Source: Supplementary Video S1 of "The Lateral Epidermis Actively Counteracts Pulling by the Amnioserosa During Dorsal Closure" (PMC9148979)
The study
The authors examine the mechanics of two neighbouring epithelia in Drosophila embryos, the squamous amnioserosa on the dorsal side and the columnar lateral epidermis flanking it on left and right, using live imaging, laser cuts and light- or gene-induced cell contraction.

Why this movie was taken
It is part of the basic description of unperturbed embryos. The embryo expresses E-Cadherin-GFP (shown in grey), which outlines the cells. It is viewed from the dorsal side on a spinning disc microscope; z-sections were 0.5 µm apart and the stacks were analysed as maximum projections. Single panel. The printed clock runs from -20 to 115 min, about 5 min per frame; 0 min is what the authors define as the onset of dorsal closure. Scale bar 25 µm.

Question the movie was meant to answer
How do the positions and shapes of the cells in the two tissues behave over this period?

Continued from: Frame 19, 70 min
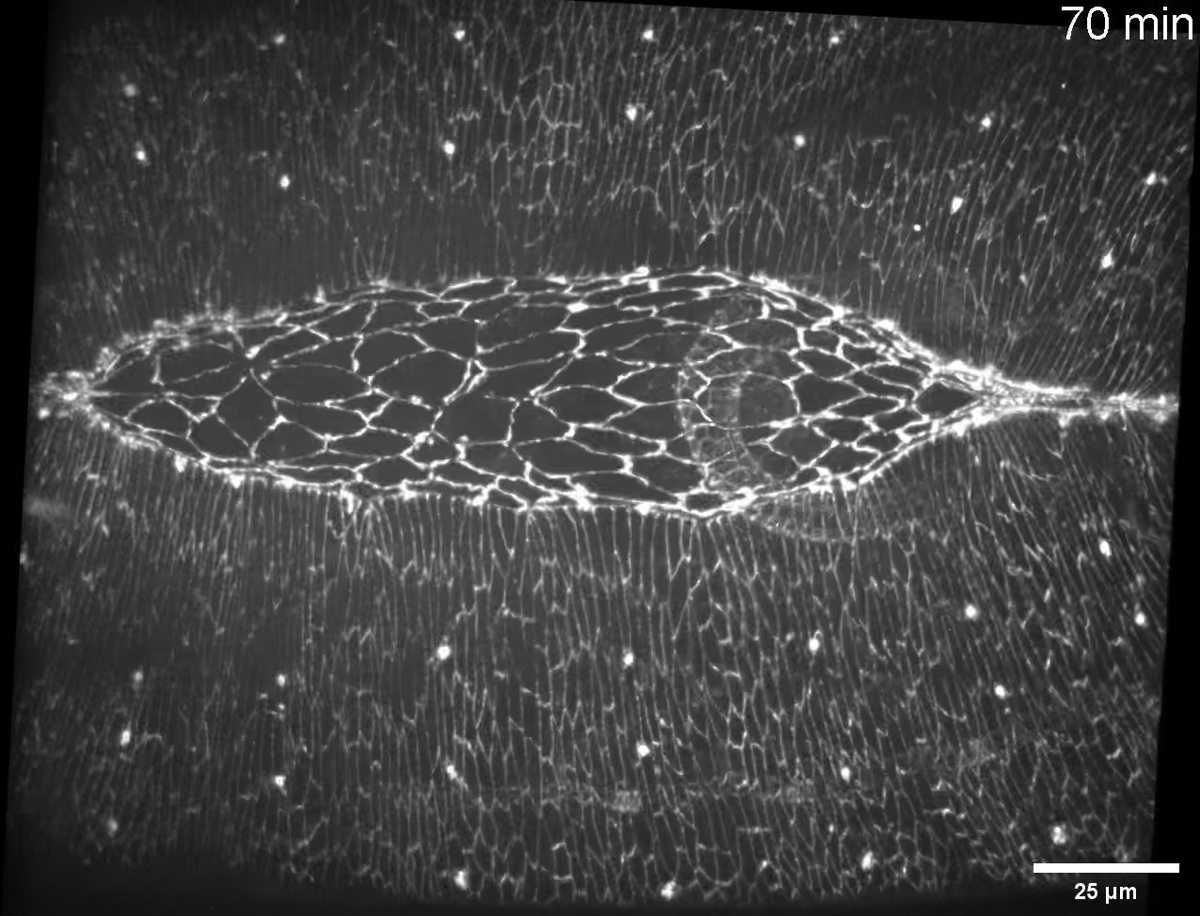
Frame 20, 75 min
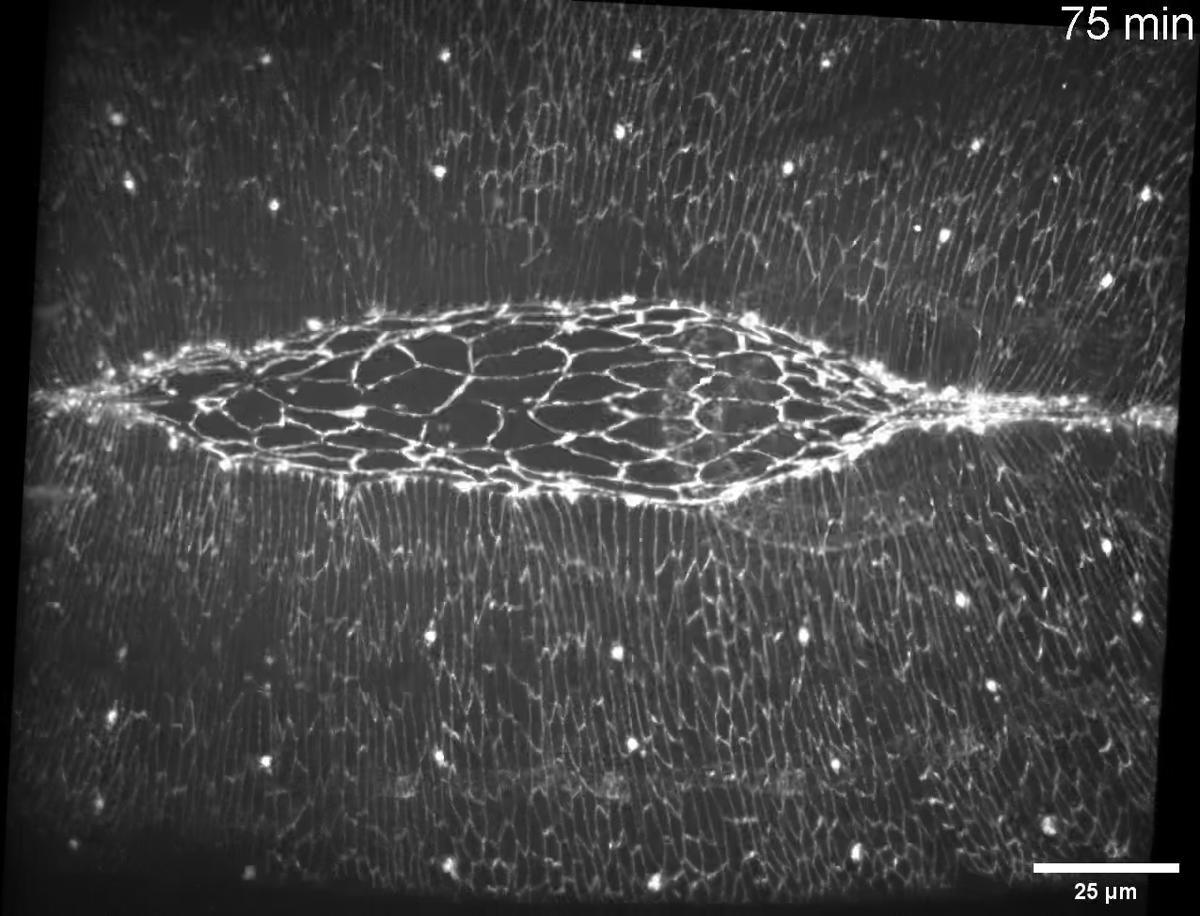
Zippering speeds up and the embryo closes more evenly along its length. The canthus near the gut primordium advances about 12 µm after allowing for drift, roughly double the previous interval, leaving a longer bright seam; the opposite canthus gains perhaps 8 to 10 µm. The flanks there already lay close together at shallow angles, so steady inward movement probably brings a long stretch of edge into contact at once, whether or not zippering forces increase.

The opening narrows from about 36 to 30 µm toward mid-length, and by 8 µm nearer both ends, so the earlier regional bias fades. Most epidermal spots approach each other nearly as much as the edges do, so the epidermis mainly travels, with modest stretch remaining over the primordium.

Amnioserosa cells keep flattening. The large rounded cell over the primordium loses height, and its smooth curved end becomes zigzag and brighter, probably because that transverse junction shortens faster than its membrane and E-Cadherin are removed. The diamond-shaped cell at the advancing canthus is squeezed into a sliver.

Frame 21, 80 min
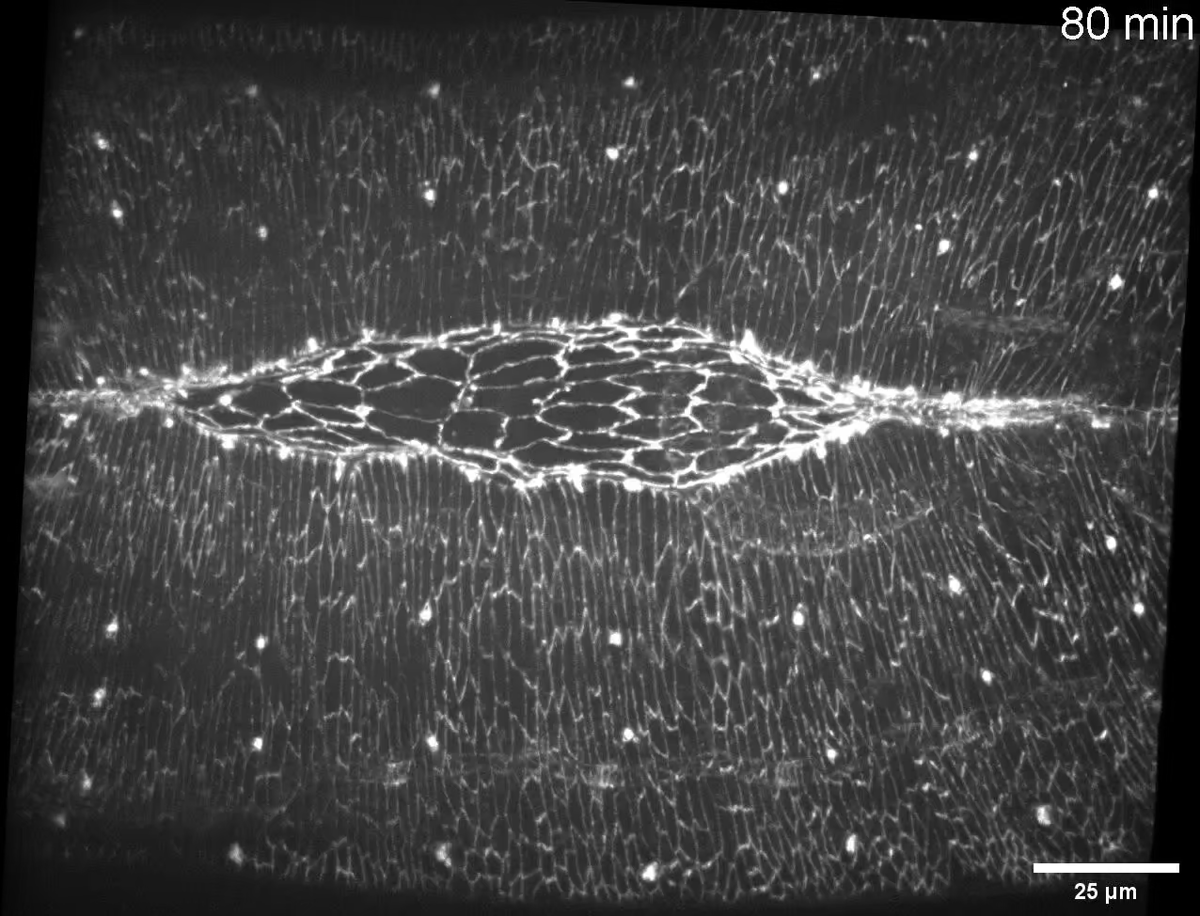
Dorsal closure continues by zippering plus flank advance, and the opening shortens from roughly 131 to 117 µm. After allowing for drift, the canthus near the gut primordium advances about 6 to 7 µm, slower than last interval's 12, while the opposite one gains about 9. This fits my view that the earlier burst reflected a long stretch of nearly touching edge meeting at once.

The opening narrows by 5 to 7 µm, from about 34 to 28 µm at its widest. In one flank, bright spots farther from the edge now move dorsally more than nearer spots and the edge, so that epidermis shortens slightly, perhaps relaxing, although tilt could contribute. The other still travels with slight stretch.

Amnioserosa cells flatten further, with marginal rows pressed into almost parallel lines. Some transverse junctions turn zigzag or beaded, probably because E-Cadherin clusters as they shorten. The epidermis slides 2 to 3 µm over the primordium's nearly stationary margin, again suggesting independent movement.

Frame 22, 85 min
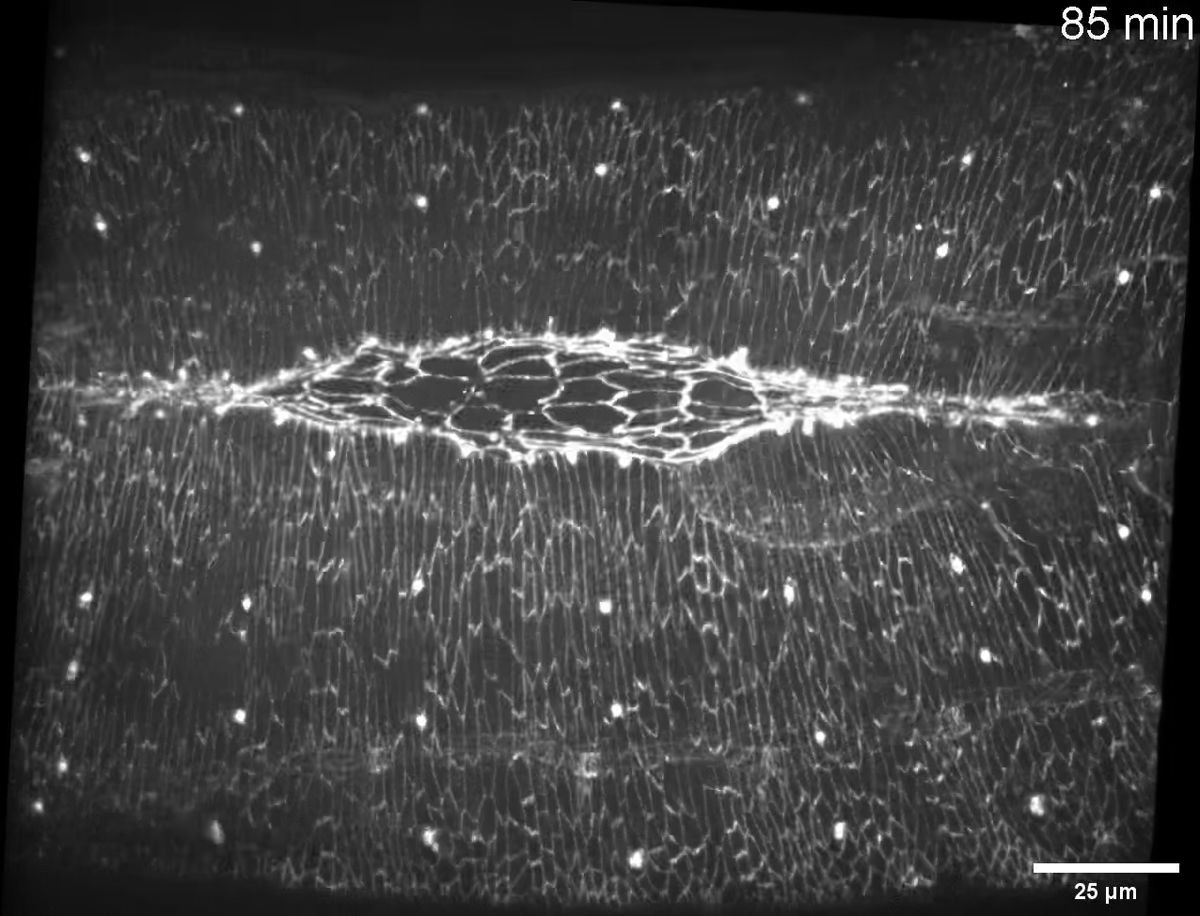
Zippering now dominates closure. The opening shortens from about 117 to 88 µm while narrowing only from roughly 29 to 22 µm at its widest. Relative to nearby epidermal spots, each canthus advances about 13 to 16 µm. As in the 75 min burst, long, shallowly angled stretches of edge probably met together. Near the primordium that figure is an upper estimate, because compressed amnioserosa slivers may remain unresolved in the bright bundle behind the canthus.

At mid-length, bright spots in both flanks approach each other at least as much as the edges do, so the epidermis travels without further stretch toward the midline. Spots near the two ends also move apart by 4 to 7 µm, suggesting slight lengthening along the body axis, though a change in embryo orientation could contribute.

Amnioserosa cells beside the epidermis collapse into stacked strips, while a few central cells keep open, lens-like outlines. Flattening is thus strongest at the margins. The epidermis again slides about 3 µm over the primordium's margin.

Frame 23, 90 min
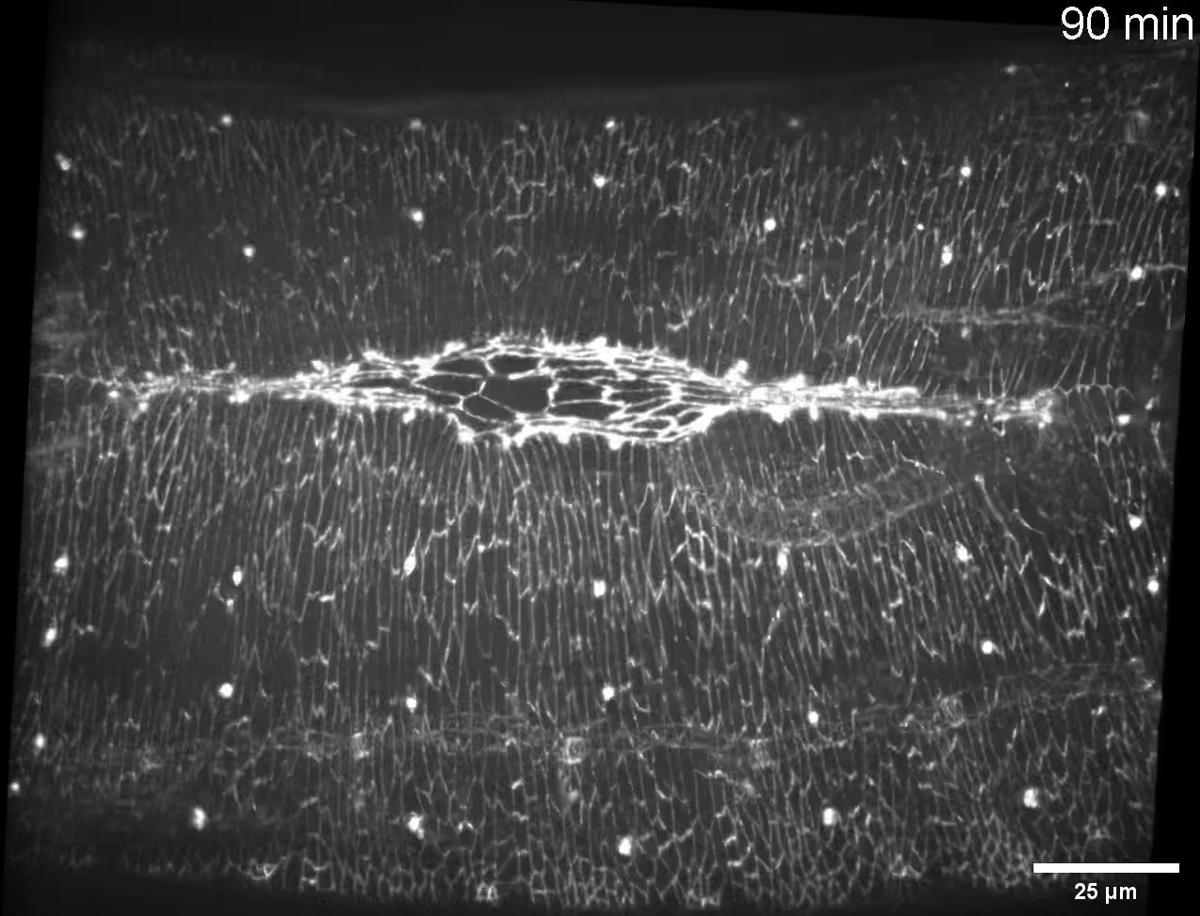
Zippering remains the main route of closure: the opening shortens from about 88 to 70 µm while its maximum width falls from roughly 22 to 17 µm. Now the end away from the gut primordium gains most, perhaps 12 µm against 5 to 6 at the other, though stacked amnioserosa strips blur both canthi.

Flank advance is uneven along the body. The edges approach by about 4 to 5 µm near mid-length but 9 µm beside the primordium, and epidermal spots at each level match or slightly exceed this, so the epidermis still travels without further stretch. It slides about 5 µm over the primordium's margin.

The amnioserosa collapses from its ends: the large cell beside the primordium-side canthus becomes strips. One central cell, however, keeps its roughly 11 µm length and becomes slightly taller, while its beaded junction with a shrinking neighbour turns continuous and straight. Contracting neighbours probably pull that junction taut, so flattening is not simply uniform squeezing by the epidermis.

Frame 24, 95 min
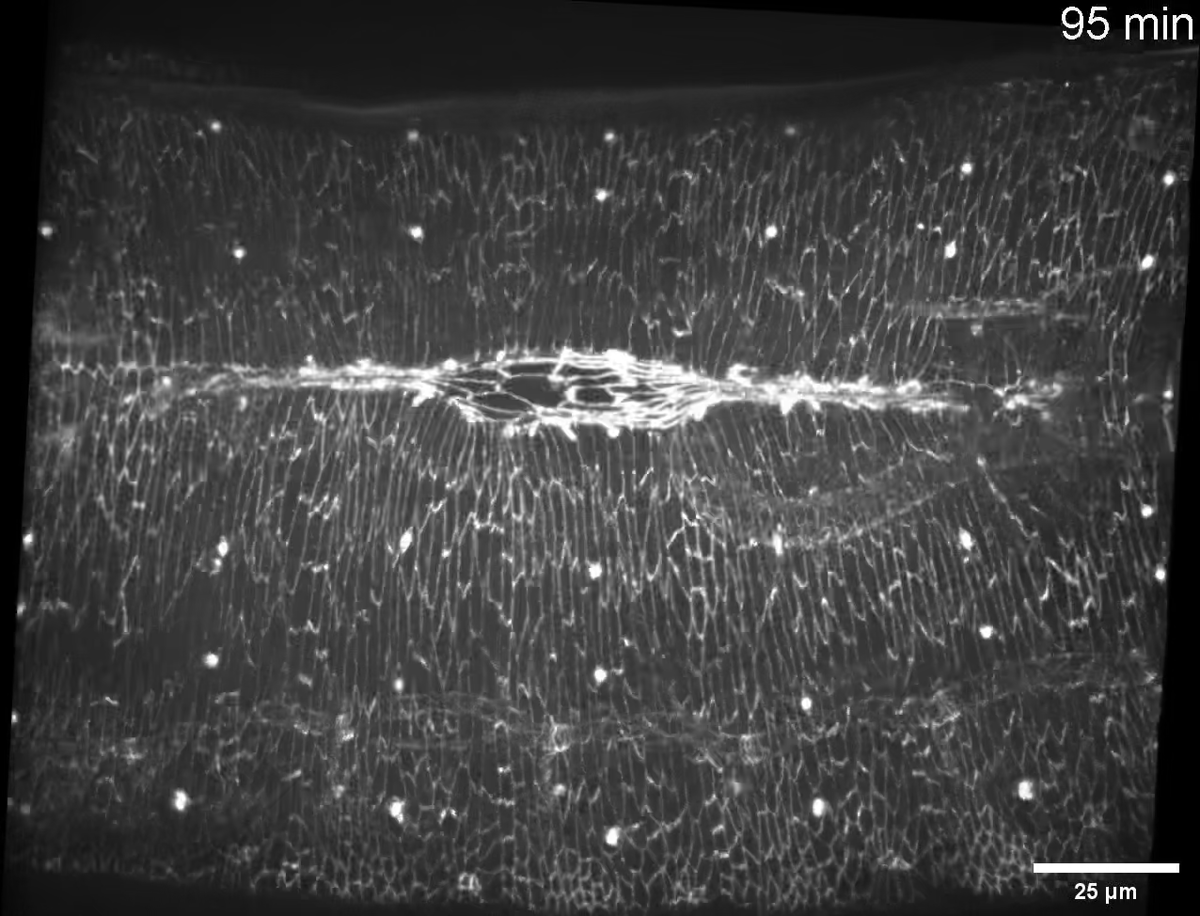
The embryo closes mainly from the end away from the gut primordium. There the canthus gains about 15 µm as stacked amnioserosa strips collapse into a narrow bundle, against about 4 µm at the other end, so the opening shortens from about 70 to 50 µm. Its greatest width falls from roughly 17 to 14 µm.

Near mid-length, epidermal spots approach across the opening by about 5 to 7 µm but the edges by only about 3 to 5 µm, so the cells behind the edge probably shorten slightly. Spots flanking the faster-closing seam also approach by about 5 µm, perhaps as the last amnioserosa strips tuck away and stretched epidermis relaxes; tilt could add to both. Beside the primordium, spots approach by only 1 to 4 µm.

The central amnioserosa cell that had become taller now drops from about 8 to 5 µm while keeping most of its length, so its resistance was temporary. A neighbour stays open with a bright, smooth outline, possibly contracting.

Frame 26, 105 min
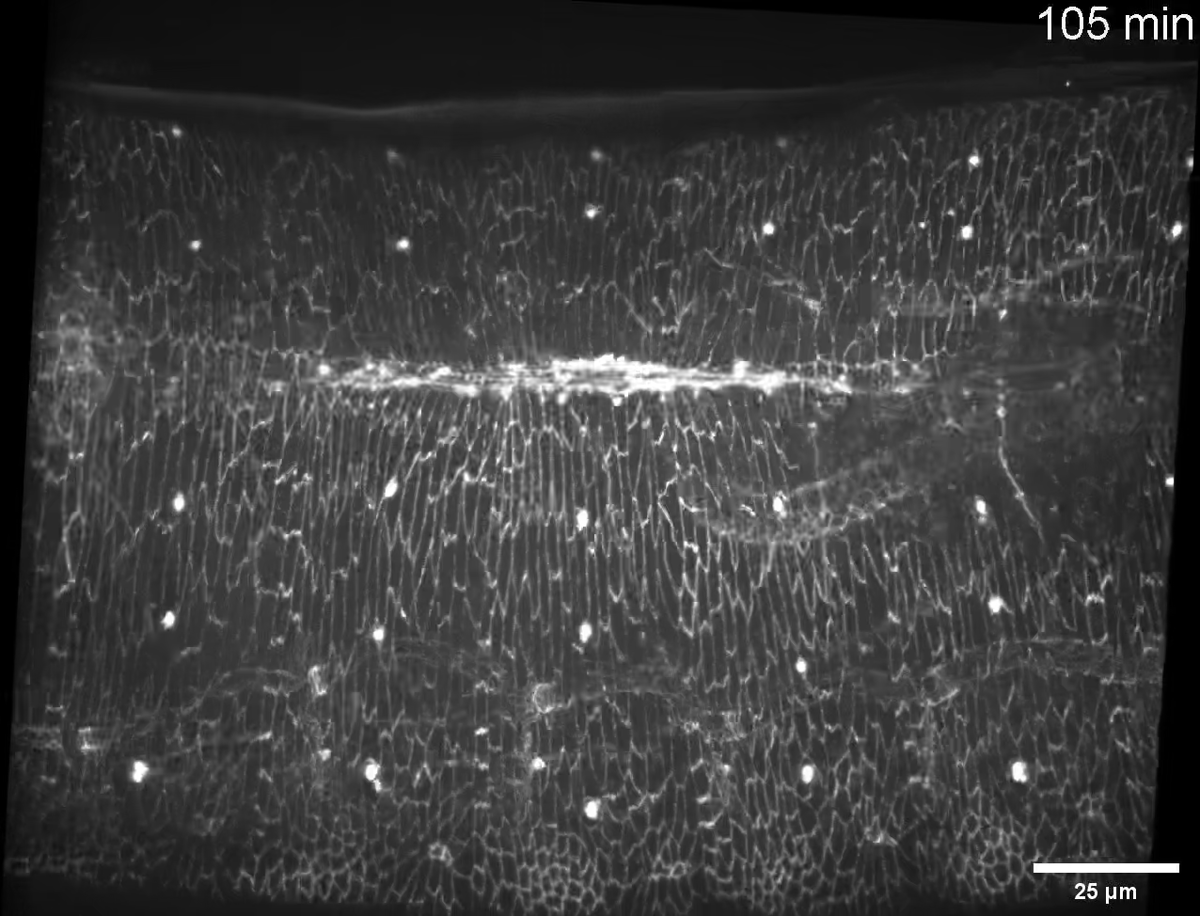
The embryo brings its flanks together along the whole former opening, and the amnioserosa loses its last resolvable outlines. The central cells still open at 95 min, including the bright, smooth one, collapse mostly within the first 5 min; thin slits then close into a bundle about 6 µm wide. The bundle still contains parallel E-Cadherin lines, so remnants may persist at the surface or just below. It recedes from both ends, leaving finer junctions between the flanks, probably as remnants internalise and the seam matures.

At mid-length, epidermal spots across the seam approach by about 12 µm but the edges by only about 8 µm, so cells nearest the seam shorten, probably recoiling as their stretch is released. In one flank, cells farther out still lengthen. Spots also spread about 10 µm lengthwise, mostly near the ends, suggesting modest elongation of the tissue; changing curvature or tilt could contribute. The epidermis slides another 6 µm over the primordium's margin.

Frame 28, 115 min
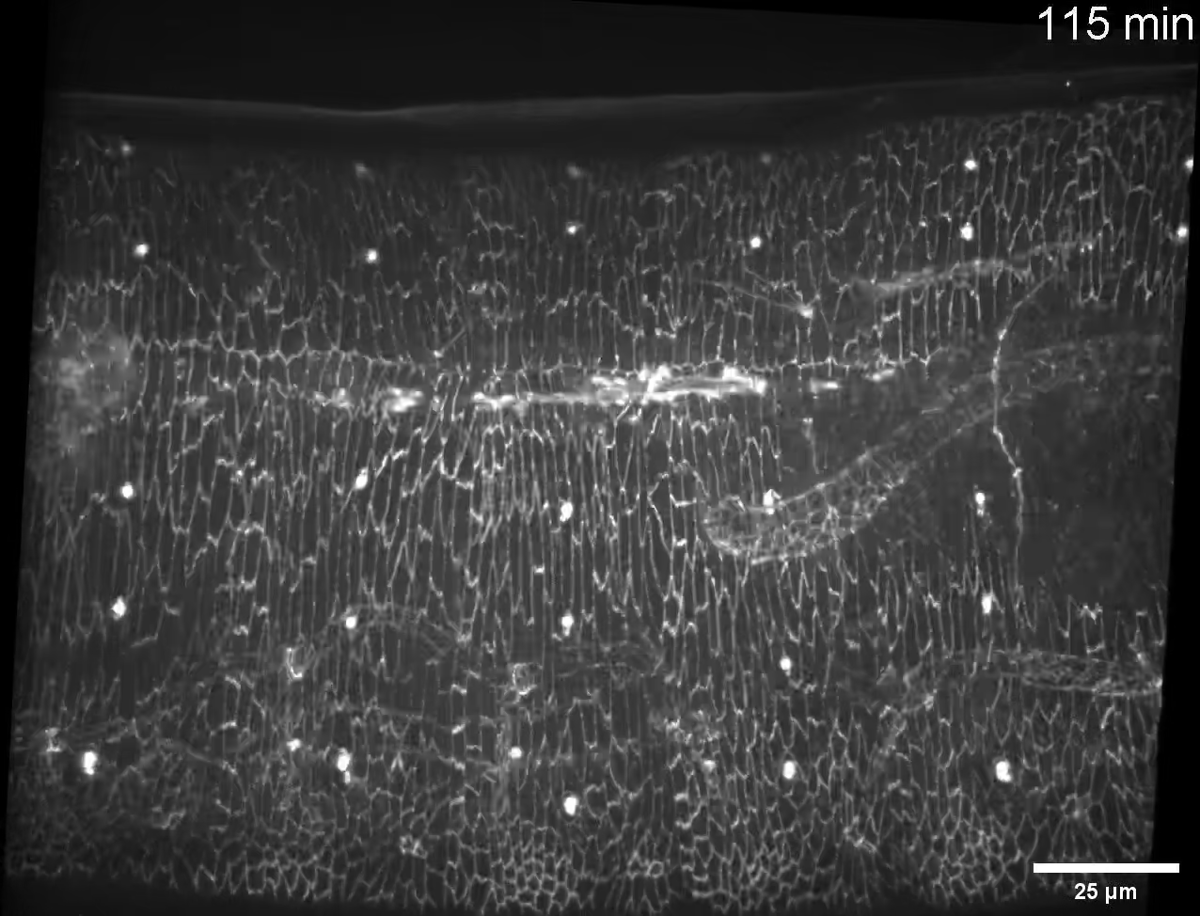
The embryo finishes joining its flanks, and closure gives way to seam maturation. A fine, nearly straight junction line now runs along most of the midline, while the bright amnioserosa bundle breaks into patches, its longest unbroken stretch falling from roughly 100 to 50 µm. The patches lie a few micrometres to one side of that line, and epidermal junctions cross them, so the remnants probably now sit beneath the epidermis.

Epidermal spots facing each other across the seam approach by only 1 to 4 µm in 10 min, and near and far spots move alike, so stretching toward the midline has largely stopped. Facing spots lie within about 3 µm of register, suggesting matched segments. They also spread some 9 µm lengthwise, though curvature may contribute.

The gut primordium now resolves into a tube whose E-Cadherin outline is about 10 µm wide, running from near the midline to a rounded bend on one side. This lopsided hook suits the hindgut, which turns to one side in stage 13 embryos (PMC11486408); a gut-associated tubule, such as a Malpighian tubule, is also possible.

